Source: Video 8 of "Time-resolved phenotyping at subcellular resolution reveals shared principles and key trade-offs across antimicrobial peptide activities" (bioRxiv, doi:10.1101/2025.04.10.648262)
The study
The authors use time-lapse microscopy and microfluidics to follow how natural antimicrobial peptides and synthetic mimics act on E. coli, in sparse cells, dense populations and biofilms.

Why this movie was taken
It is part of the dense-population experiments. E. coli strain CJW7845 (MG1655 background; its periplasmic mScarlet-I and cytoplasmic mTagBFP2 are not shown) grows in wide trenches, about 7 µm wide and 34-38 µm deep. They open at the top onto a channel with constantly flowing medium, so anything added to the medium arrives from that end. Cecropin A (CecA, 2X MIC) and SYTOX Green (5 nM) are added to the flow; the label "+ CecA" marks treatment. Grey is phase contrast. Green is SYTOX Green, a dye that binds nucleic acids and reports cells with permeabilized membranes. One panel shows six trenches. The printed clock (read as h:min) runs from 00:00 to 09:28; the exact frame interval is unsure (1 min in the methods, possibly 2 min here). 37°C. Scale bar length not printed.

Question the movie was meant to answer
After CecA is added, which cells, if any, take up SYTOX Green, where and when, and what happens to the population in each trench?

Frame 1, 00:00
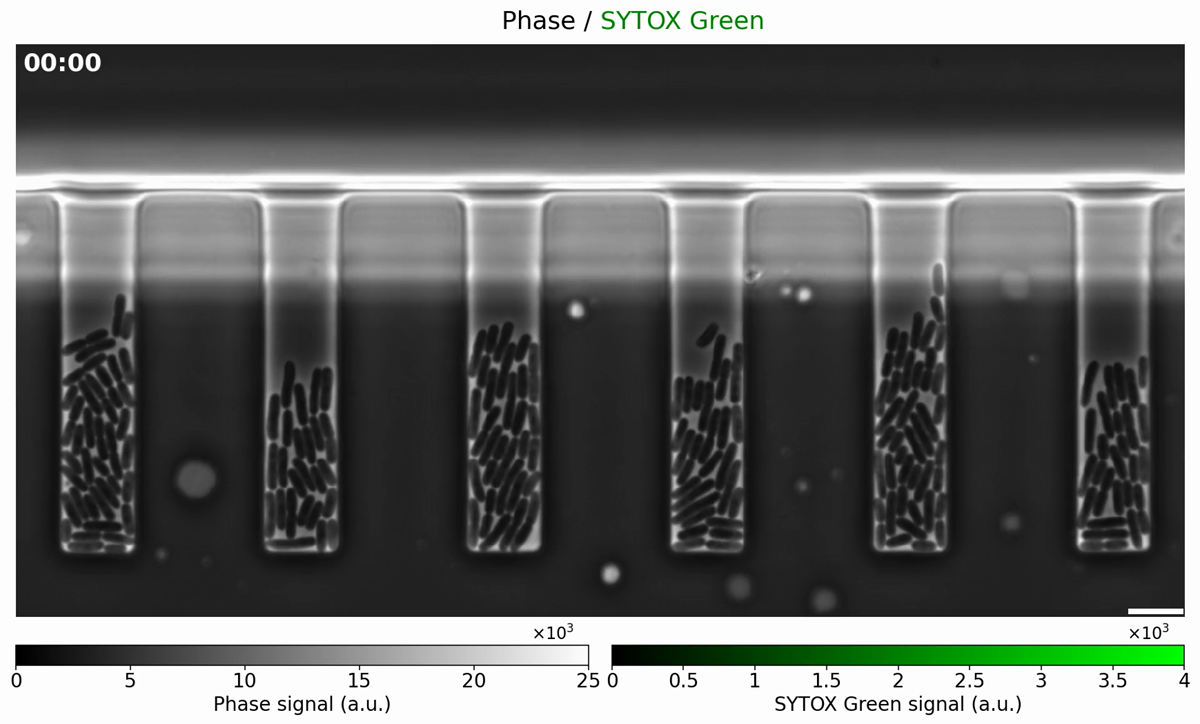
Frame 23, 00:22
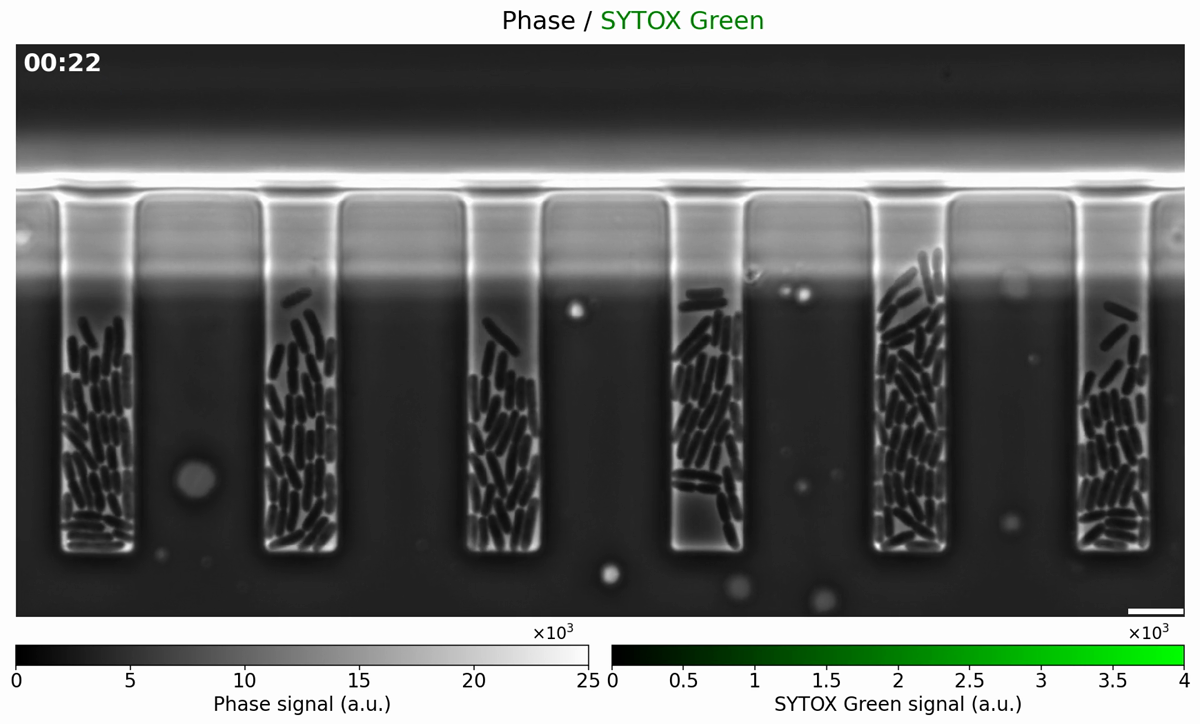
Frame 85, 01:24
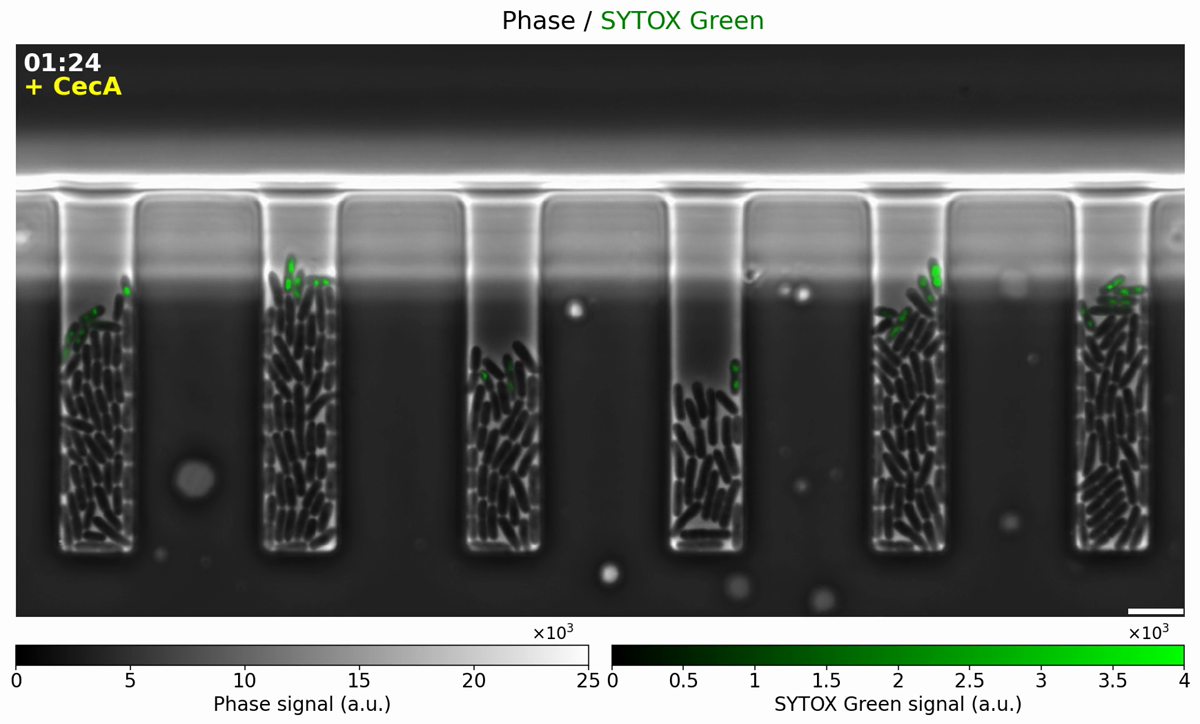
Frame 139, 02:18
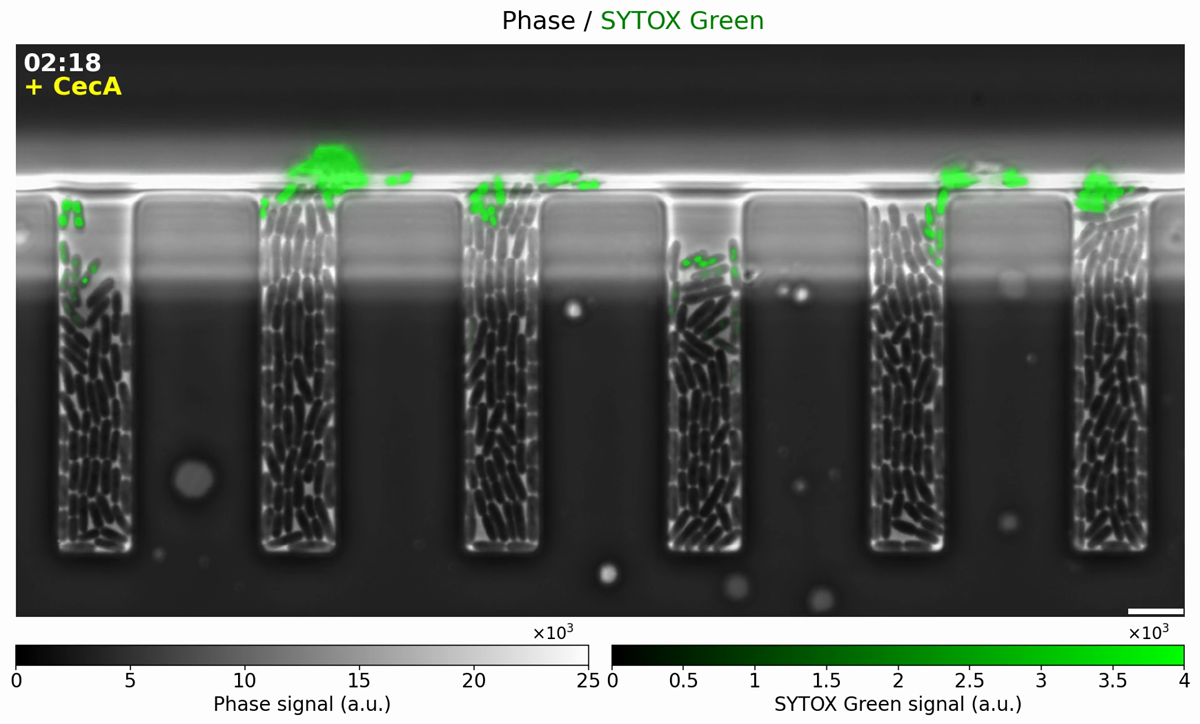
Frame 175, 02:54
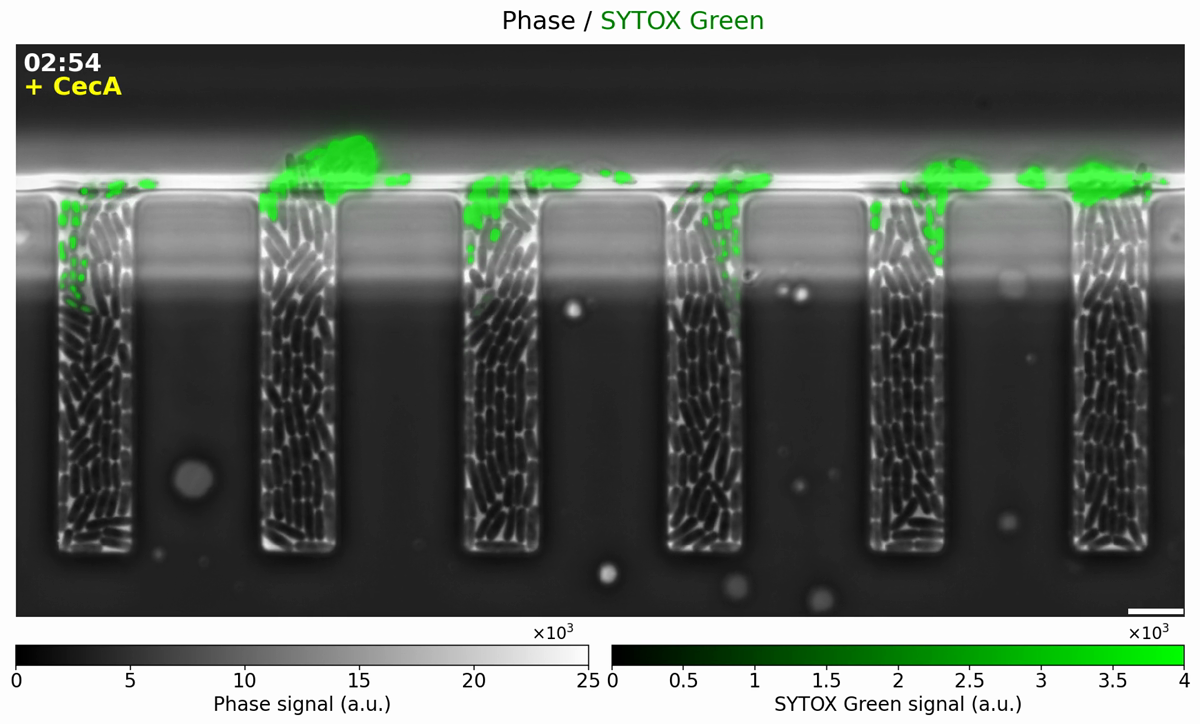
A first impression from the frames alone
Columns fill their trenches only after front cells start to die: CecA may turn a leaky colony into a plugged one. Seen: for about the first hour the colonies shed loose unstained cells and show little sustained net lengthening; the third and fourth are shorter at 01:04 than at 00:00. Once SYTOX-positive cells appear at the fronts (00:53-01:20), all six columns lengthen and every mouth is reached by about 02:48. Inference: permeabilized cells that no longer swim could cap the loose front and trap growing siblings, or sublethal CecA could stop motility. Killing a few cells would then raise the trench population and build the packing that appears protective. Ordinary late filling after loading, or an effect of the medium switch, is the main alternative.

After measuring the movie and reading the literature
Bacterial columns lengthen once front cells are damaged
In six of six narrow trenches, bacterial columns that had been losing new cells as fast as they grew stopped losing most of them and filled up at about the time an antimicrobial peptide visibly damaged the front cells, but whether the damaged cells cause this was not tested.

The decisive tests are missing: the paper's movies hold no mock-switched or untreated wide trench and no non-motile strain. What follows is a well-timed change whose cause is open.

Bacteria in an open trench grow outward and lose their front to the flow. In this movie that balance changes when the peptide visibly damages the front. Mean column length is 20.8 um at the start and 19.9 um at first staining; then 6 of 6 columns lengthen at 0.17-0.30 um/min and pass 31 of 34 um by about 02:27. Front loss averages 0.25 um/min in the 20 frames before the first stain and 0.02 in the 20 after, lower in 6 of 6 trenches (p=0.031). Deep cells do not grow faster than at the start (0.0205 against 0.0144/min). So the columns mainly fill because they stop losing cells.

Video 7, with LL-37, also lengthens in 6 of 6 trenches, but its loss falls at first stain in only 4 of 6 (p=0.31). The timing claim therefore holds for these six CecA trenches and is weaker for LL-37.

Why loss stops is inference. Stained patches are stiller than unstained ones beside them in 5 of 6 CecA trenches and 6 of 6 LL-37 trenches. Stained objects are almost motionless in 8 of 9 cases with LL-37 but only 4 of 9 with CecA; the other five ride outward with the column. Sticking is thus real for some cells and not the rule. LL-37 has more stuck objects and a weaker loss drop, which anchoring alone does not predict. Filling also begins before visible staining in 9 of 12 trenches, from dye lag or an earlier effect of the peptide, and one cell was held at the wall 11 frames before staining.

Ordinary filling is less likely, because cells grew over an hour in flow before imaging and Mag2 columns stay near 30 um for 200 min. A flow disturbance at the switch remains possible (S8C-D). Killing is not needed for a full trench: Video 9 and Bac7 trenches start full, and the PR-39 trench filled while growing.

The authors plot the rise (Figures 5G, S8A, S8C-D) but discuss peptide absorption, which Figure S10 alone depicts. Dead cells as peptide sinks (PMC6298785) and as physical barriers (PMC7274471) are known. What is left is reduced washout timed to front damage, a modest new case awaiting a mock switch.

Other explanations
1. Flow or medium disturbance at the switch (about 0.2). For: S8C-D show a brief front rise after injection, then contraction, and loose cells linger in mouths near frames 28-43. Against: filling exceeds the earlier length by about 10 um, and LL-37 stains later although its label also appears at frame 24.

2. Sublethal peptide effect (motility or surface charge) before permeabilization (about 0.2). For: onset leads visible stain in 9 of 12 trenches; LL-37 loss is already lower before stain in 4 of 6. Against: CecA loss is not lower before stain in 4 of 6. Swimming cannot be scored at this interval.

3. Ordinary filling, late loading or light exposure (about 0.15). For: Video 6 fills while still growing; Video 9 and Bac7 trenches start full. Against: over 1 h of growth in flow before imaging; flat mean length until stain; Mag2 columns with a thin arrested layer stay near 30 um for 200 min, though in another strain.

4. Faster growth: not supported against the starting rate; recovery from the noisy low in frames 46-66 (0.0091 to 0.0144/min) could contribute.

5. Optical artefact: the bright band weakens tracking, but the rise is visible by eye and starts below the band in T3 and T4.

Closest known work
Nearest: the source preprint 10.1101/2025.04.10.648262 (opened) plots the same rise and does not interpret it as retention.

PMC6298785, Snoussi 2018 (opened by passages): absorbing, non-growing E. coli retain LL37 and spare growers. Differs: nonmotile motA deletion, no eroding front, protection by uptake.

PMC7274471, T6SS corpse barriers (opened by passages): dead cells accumulate at an interface and shield those behind, in model and microfluidics; lysis removes the barrier. Same: a physical dead layer. Differs: it blocks a contact weapon; no claim that it keeps kin from washing out.

PMC12467774, review (opened by passages): dead cells as peptide sinks. Physical retention is not in the passages seen.

PMC5736615, thanatin (opened by passages): charge neutralization and agglutination of E. coli. Differs: bulk assay.

PMC7016129, CecA on biofilms (abstract only): disruption, opposite outcome.

Left as new: a fall in front loss timed to first permeabilization, in 6 of 6 CecA trenches of one movie.

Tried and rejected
First front tracker failed when a column lifted off the floor; replaced. Whole-frame difference not used, because the front crosses a bright band. Deep-zone persistence also rises, so stillness is partly packing. My earlier wording that shedding stops before stain was narrowed: with fixed 20-frame windows CecA loss is highest just before stain and falls after it. My earlier claim from three still cells was widened to 18 objects; five of nine CecA objects move with the front. Per-cell counting was not attempted. 'Killing builds the protective packing' is rejected as a general rule. A search for permeabilized E. coli sticking under cecropin found no match.

